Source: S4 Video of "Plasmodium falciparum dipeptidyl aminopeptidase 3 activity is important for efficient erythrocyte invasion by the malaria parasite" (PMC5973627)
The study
The authors study the protease DPAP3 in blood-stage Plasmodium falciparum grown in human red blood cells. In the F8cKO line, DPAP3 is tagged with mCherry, and rapamycin (RAP) activates DiCre to cut out the catalytic domain together with the tag.

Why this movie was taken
To compare control and RAP-treated parasites at the end of the blood cycle. Ring-stage parasites received DMSO (control, upper row) or RAP (lower row). After 44 h, schizonts were Percoll-enriched, held 4–5 h in compound 2 (C2, a reversible inhibitor of protein kinase G that arrests them before egress, the exit from the red cell), washed, and filmed from 6 min after C2 removal. Left: DIC; right: DPAP3-mCherry (red), to which hemozoin adds some autofluorescence. DIC images were taken every 5 s, mCherry every 25 s. The printed clock (min:s after filming began) runs from 00:00 to 17:30. Scale bar 10 µm.

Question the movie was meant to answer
What do the infected cells do after C2 removal, and do number or timing of any events differ between DMSO and RAP?

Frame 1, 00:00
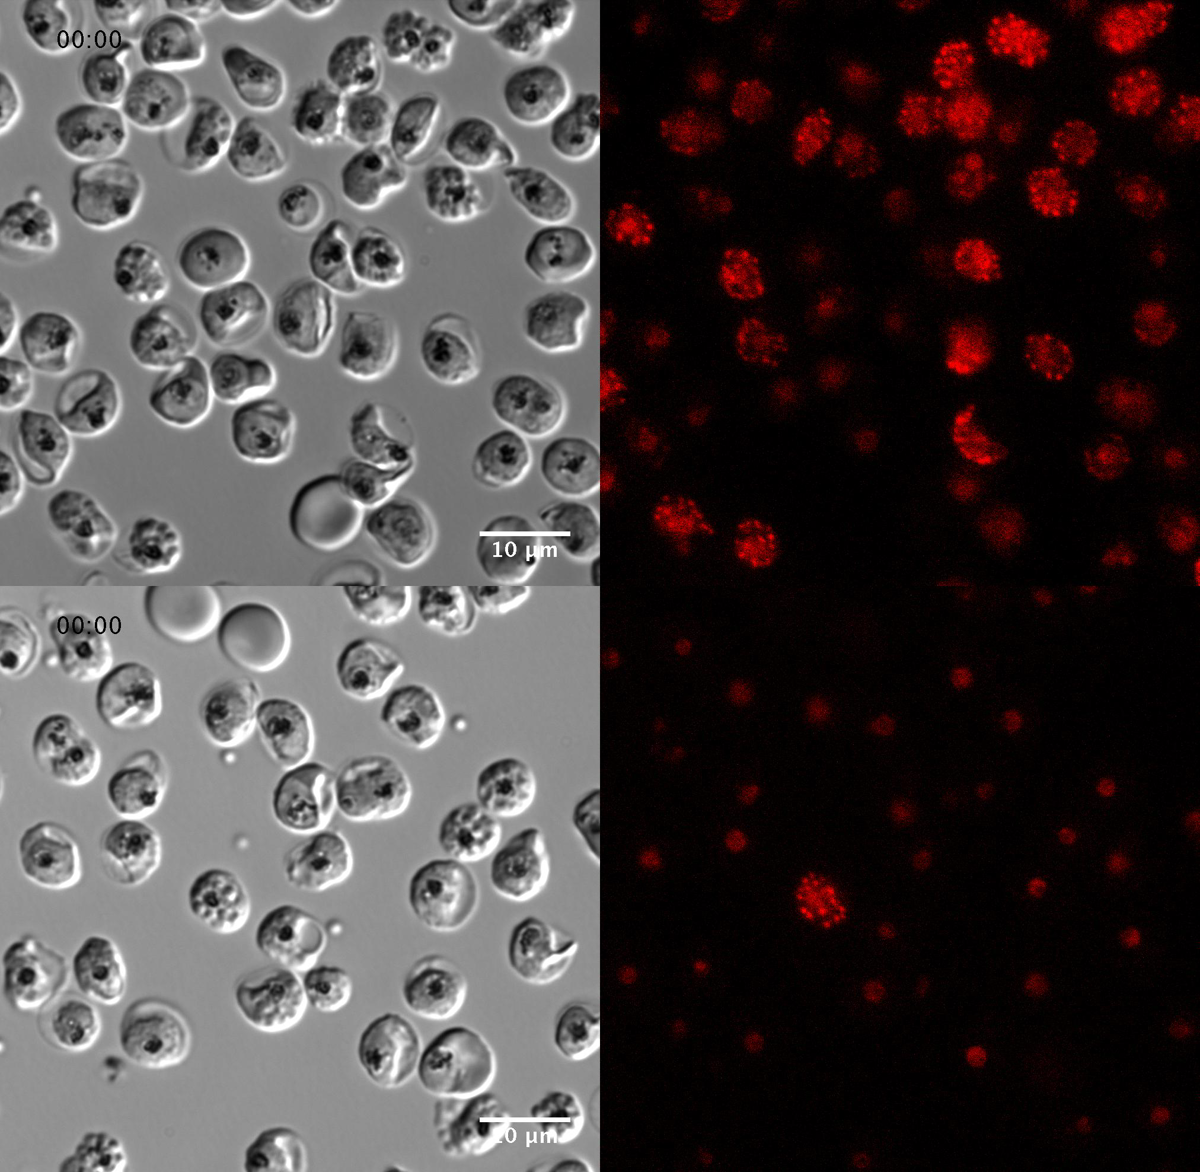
Each infected red cell holds a schizont, in which one parasite has divided into many daughter merozoites within a parasitophorous vacuole, around a residual body containing hemozoin, the crystallised haem left from digested haemoglobin. From other work, PKG activity triggers release of the protease SUB1 into the vacuole; the vacuole membrane then breaks, followed shortly by the red cell membrane, freeing merozoites to invade new cells [PMC5500368]. C2 holds schizonts just before this step, so washing it out lets both populations start nearly together. The experiment asks whether losing DPAP3's catalytic domain changes how many schizonts rupture, or when.

Six minutes after washout, most cells in both rows are still intact, with dark hemozoin, and the most mature show lumpy clusters of merozoites. The few smooth cells without pigment are uninfected. In many controls, DPAP3-mCherry forms numerous puncta, as expected if each merozoite stores it in a small apical compartment; in another tagged line it was punctate and distinct from micronemes, rhoptries and dense granules [PMC5839547]. Dimmer, diffuse controls may be younger or out of focus. After RAP, nearly every cell keeps only one compact spot, best explained by hemozoin autofluorescence, so excision was efficient. One RAP-treated schizont retains bright puncta: it probably escaped excision and still carries DPAP3, an internal exception worth following.

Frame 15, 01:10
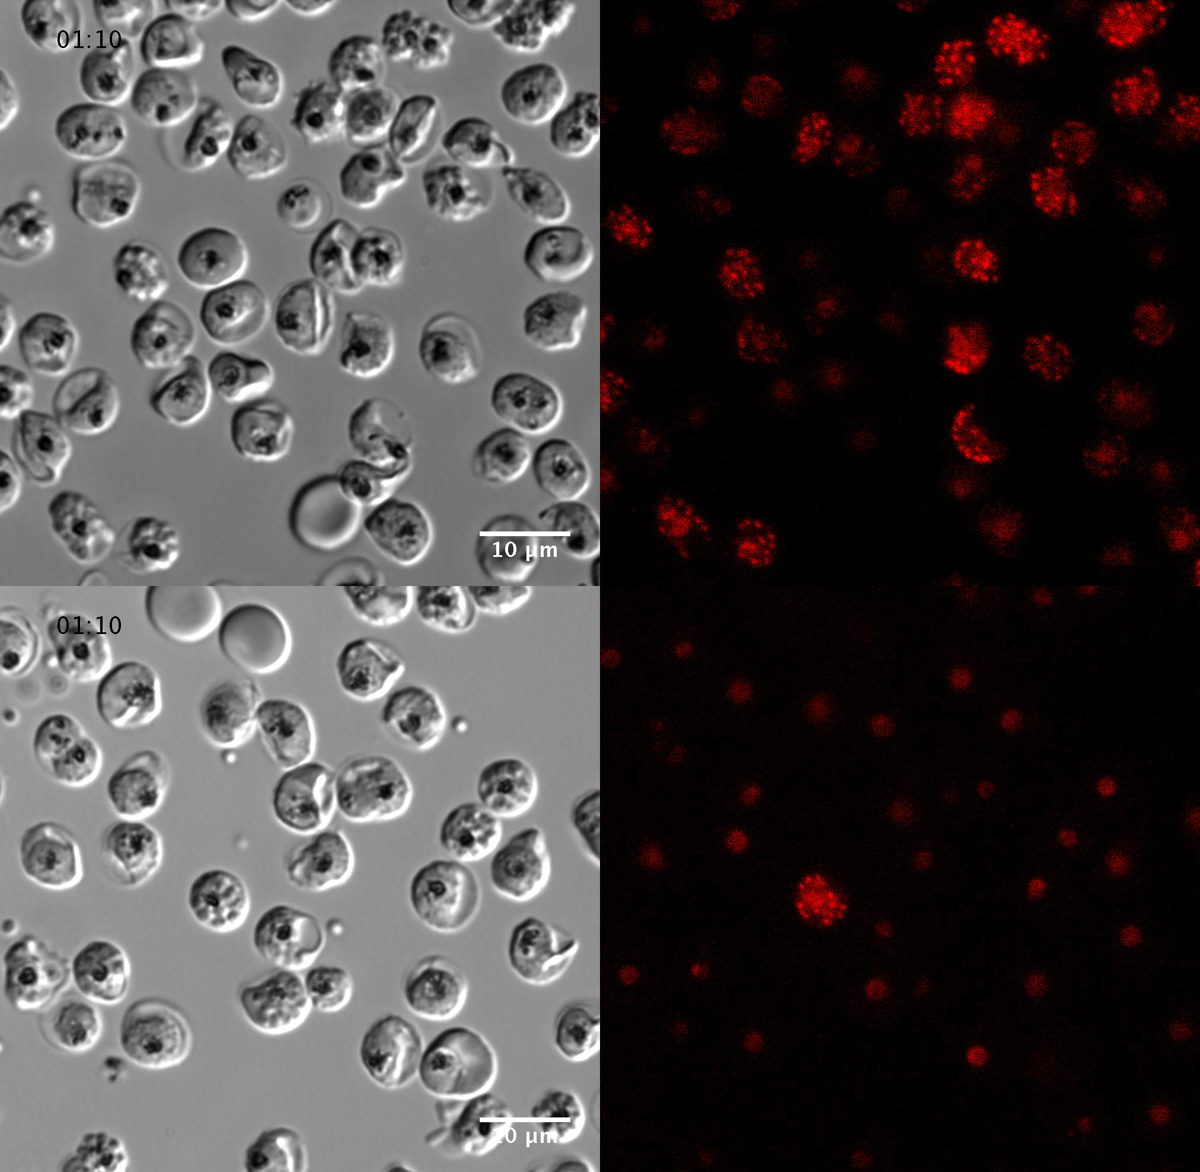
Both populations are still in the lag between PKG release and egress: no schizont in view has ruptured in either row, about seven minutes after washout. The signalling and SUB1 proteolysis that prepare egress may already be under way, but neither DIC nor this reporter shows them directly. A few lumpy schizonts look slightly rougher in outline, which may be merozoites shifting beneath a slack membrane, though this is too subtle to call vacuole breakdown.

By 01:10, a few merozoite-sized bodies have drifted in at the edge of the RAP-treated field, although the infected cells beside them remain intact. They probably come from a schizont that burst just outside the view. A few similar bodies already lay free in this field at 00:00, so an occasional early rupture before filming is also possible; neither says anything about rate.

Control merozoites keep their DPAP3-mCherry puncta, so there is no sign of bulk discharge. The control field dims by about a quarter between 00:45 and 01:10 while the RAP-treated field does not; so sudden a change across intact cells is more likely a focus shift than photobleaching or secretion. The RAP-treated schizont that escaped excision also remains intact and punctate.

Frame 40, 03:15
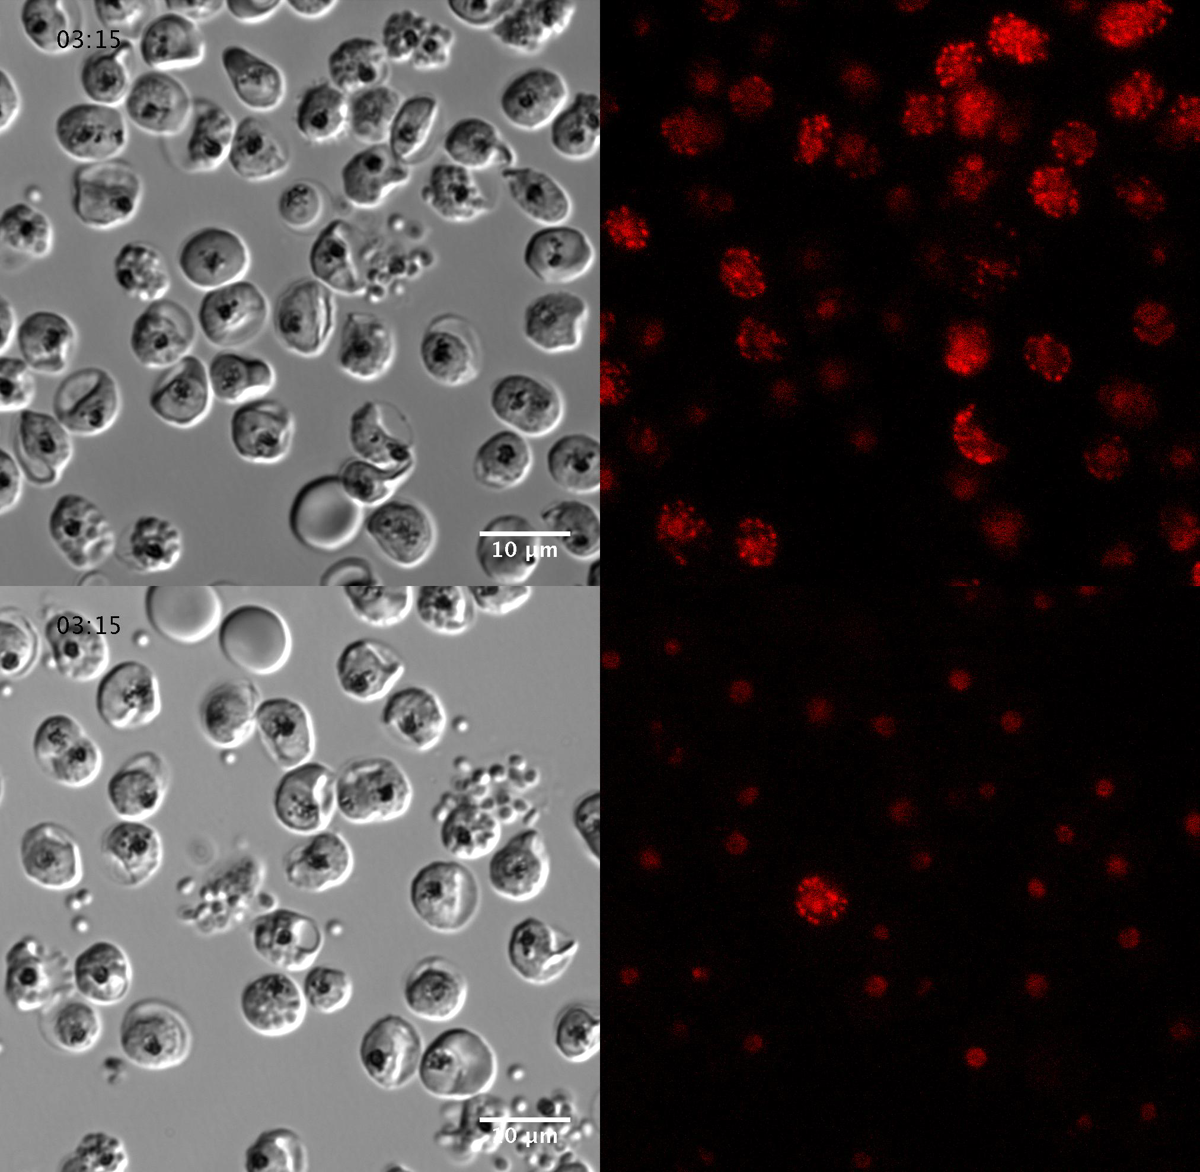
Egress is now under way in both cultures. In the control, one schizont burst between 02:10 and 02:35, scattering merozoites beside an intact neighbour. In the RAP-treated row, at least three ruptured by 03:15, two of them after 02:55. Release within one 20 s gap implies abrupt loss of the red cell membrane, with pressure or elastic recoil probably driving dispersal.

One of the RAP-treated cells that burst is the schizont that escaped excision; its DPAP3-mCherry still looks compact because fluorescence is sampled less often than DIC. The others lacked DPAP3 puncta, so losing the catalytic domain does not block rupture. These counts are too small to compare rates.

Another lumpy RAP-treated schizont has rounded up, with merozoites now distinct inside. In other work, such rounding precedes egress, so it may be next.

The freed control merozoites keep scattered, fainter DPAP3 puncta, so not all the protein was discharged; spreading out of focus or partial secretion could explain the dimming.

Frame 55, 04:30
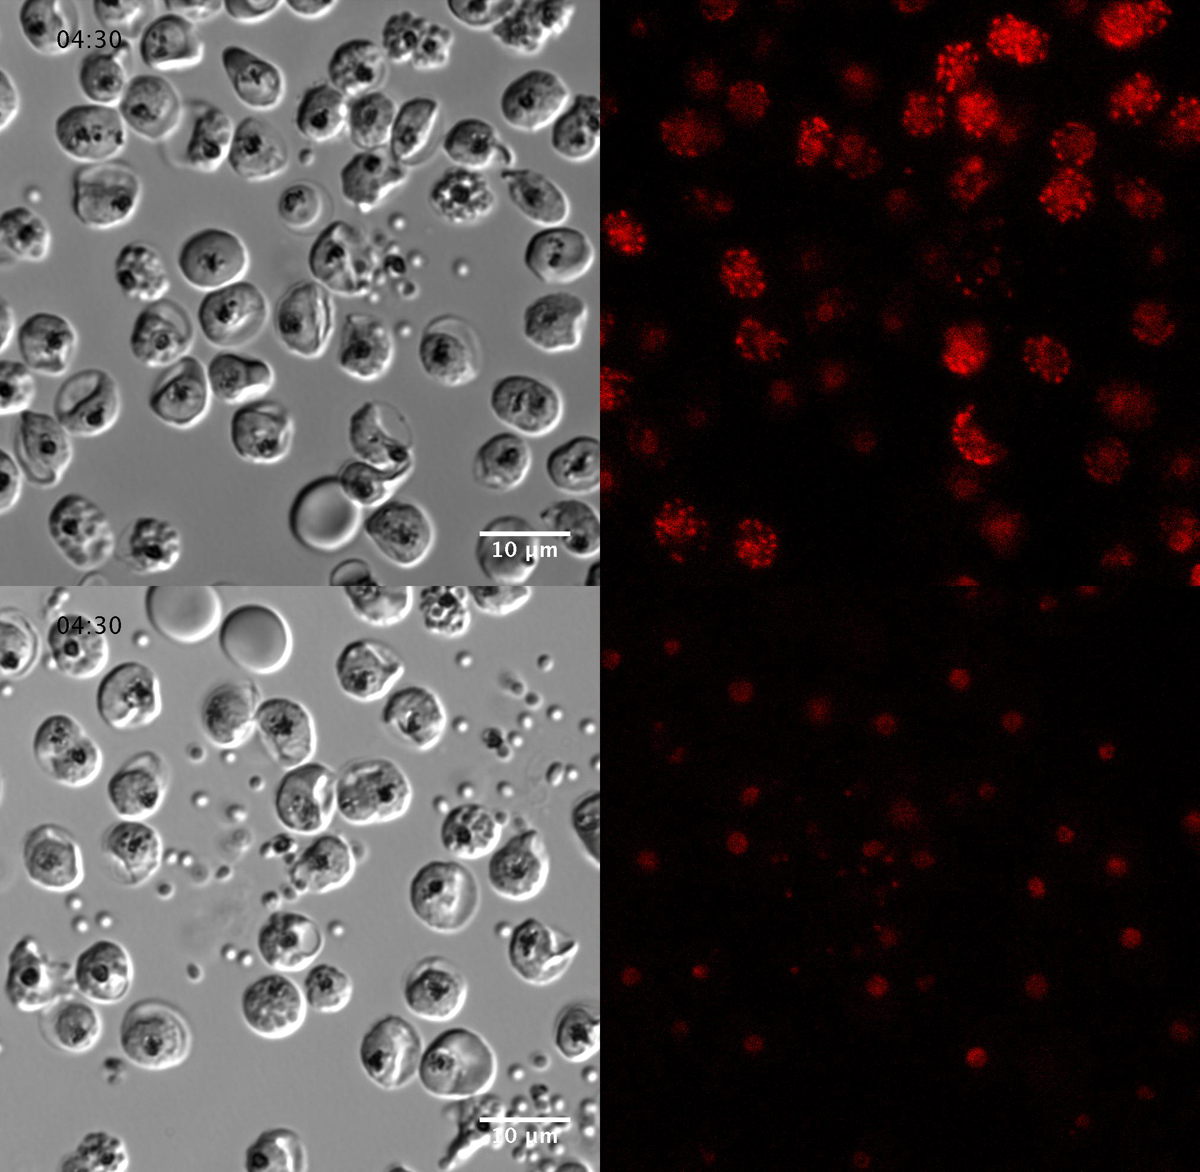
No further schizont ruptures in either culture, so this interval is dispersal plus preparation for the next bursts. The freed RAP-treated merozoites separate from one another and spread among intact cells, leaving dark hemozoin-bearing residual bodies behind. Diffusion and fluid flow probably carry them, and I see no clear invasion.

The escaped schizont's DPAP3-mCherry now agrees with its rupture: by 03:30 the bright cluster had become scattered faint puncta, some still visible at 04:30. As in the control, some tagged protein stays with the merozoites, and dimming could again reflect defocus or partial secretion.

A RAP-treated schizont at the field edge rounded up between 03:50 and 04:05, with merozoites becoming distinct around the pigment. A lumpy control schizont has made the same change, its DPAP3 puncta spreading apart without dispersing. Vacuole breakdown, freeing merozoites inside a still-intact red cell, would explain this, so both are probably near egress. The RAP-treated cell already rounded at 03:15 has not burst, so the wait after rounding can exceed a minute.

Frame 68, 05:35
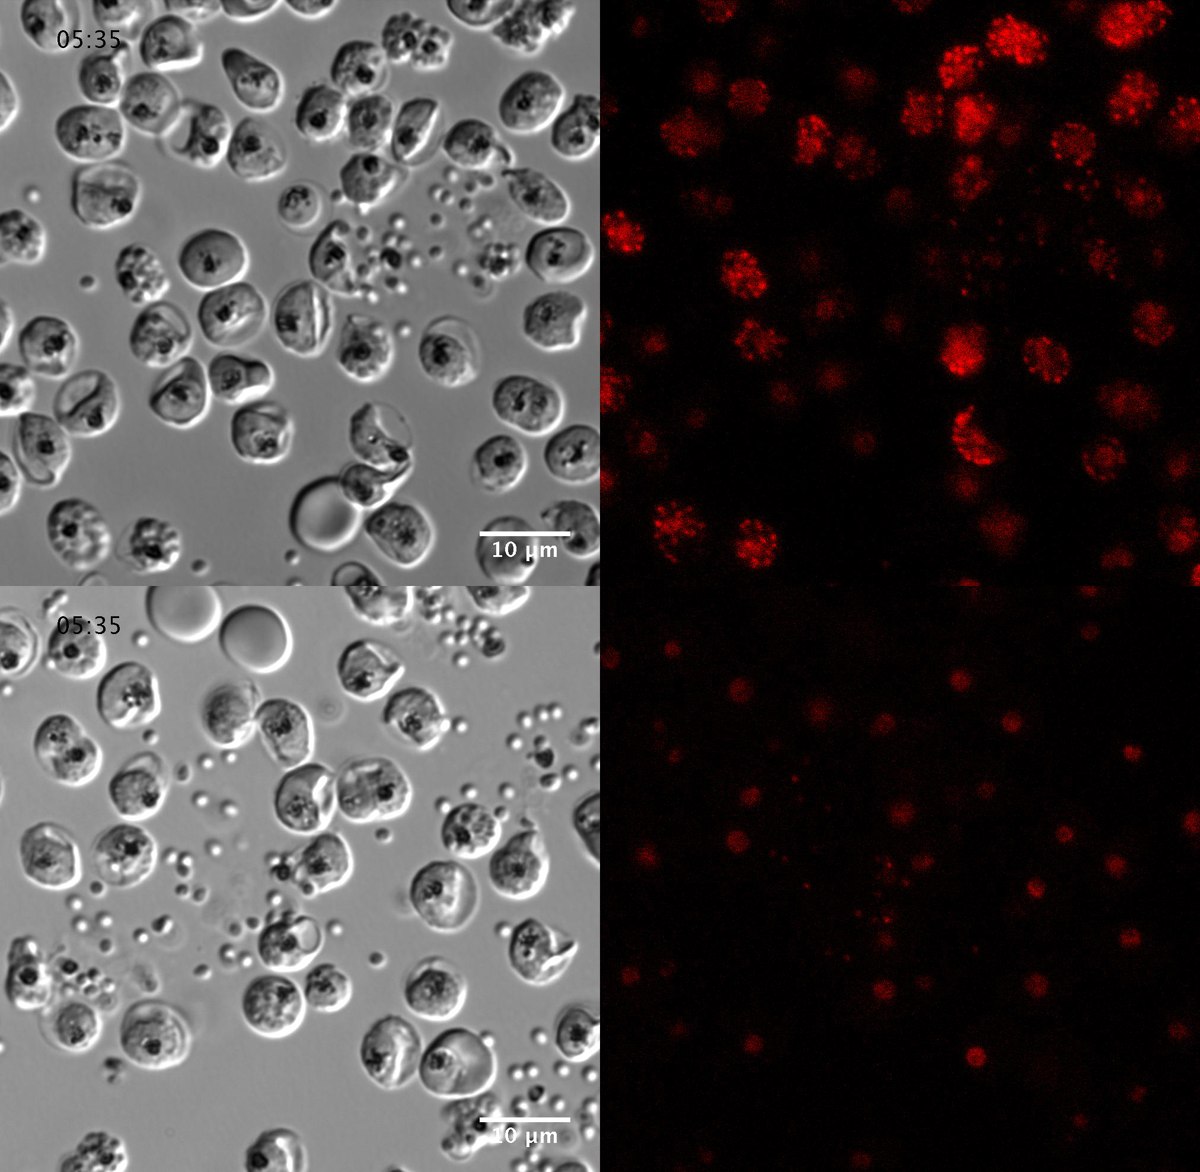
Egress continues in both cultures, and the rounded state with distinct merozoites again predicts rupture. The control schizont whose merozoites became distinct earlier loosened around 04:50–05:00 and scattered them by 05:10, leaving the pigmented residual body. The RAP-treated schizont at the field edge burst by 04:40, well under a minute after the same change. Another RAP-treated cell passed from compact to distinctly lumpy and ruptured between 04:40 and 05:00. Yet other rounded RAP-treated schizonts remain intact, including the one seen at 03:15, so the wait for final red cell membrane breakdown varies from under a minute to over two minutes.

The control's DPAP3-mCherry was nearly unchanged at 04:30, just after its merozoites became distinct. By 04:55, with the merozoites still grouped, it had lost roughly a third or more of its signal while intact neighbours held theirs, and only then did it break into scattered, faint puncta. The protein is therefore not emptied well ahead of egress, but part of it is probably released in the last half minute, between vacuole breakdown and dispersal; slight defocus as the cluster moves could add to the fall.

Visible ruptures now number about two in the control and five after RAP, one of those the unexcised cell. DPAP3 loss is not visibly delaying egress, but one field each cannot establish rates.

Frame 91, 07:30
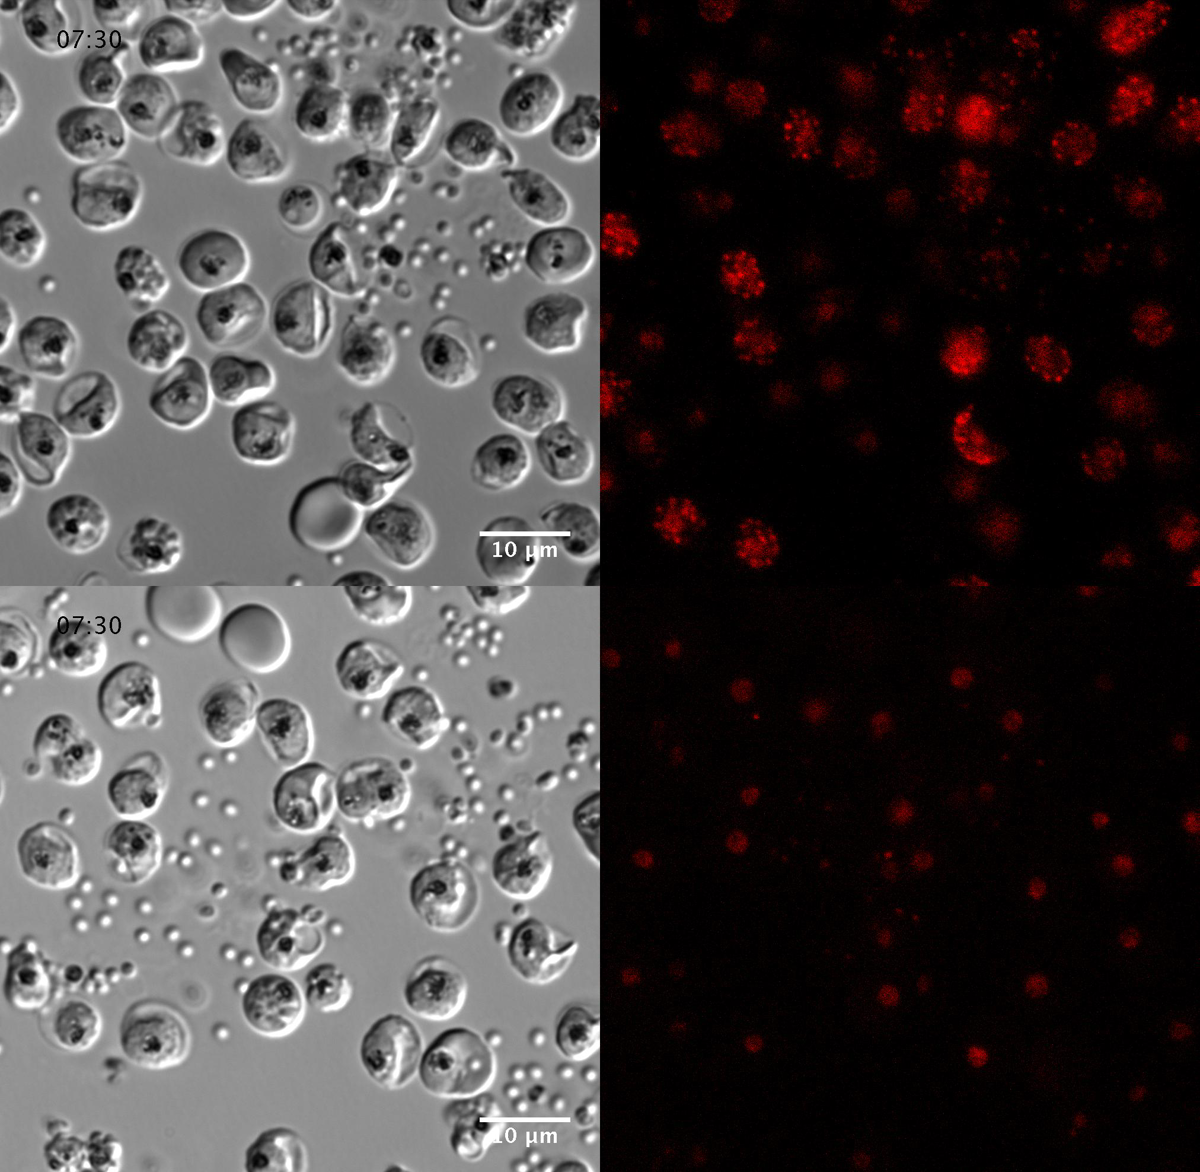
Egress continues in both cultures, now with a burst of activity in the control. Two touching control schizonts, one a lumpy double cluster with two hemozoin bodies, both opened between 06:10 and 06:15 and scattered their merozoites over the next 20 s. Such close timing may be chance, or one rupture may have disturbed a neighbour already at the brink. Their DPAP3-mCherry was still bright at 06:10 and had become faint, dispersed puncta by 06:50, so no large loss came well before rupture. Neighbours still hold bright puncta, so general bleaching cannot explain the drop. Another control schizont rounded up between about 05:40 and 07:00, its merozoites pulling into a compact sphere, but remains intact. Rounding of this kind precedes vacuole breakdown in other work [PMC11731718].

After RAP, a lumpy schizont burst by 05:55, spreading its merozoites within 20 s and then more slowly over the next minute. A second, at the field edge, loosened around 06:50 but its merozoites remain clumped, perhaps because membrane remnants hold them. At least one rounded RAP-treated schizont remains intact.

The visible tally is now about four control and six or seven RAP-treated ruptures. The control is thus narrowing the early gap, strengthening the case that losing DPAP3 does not obviously delay egress.

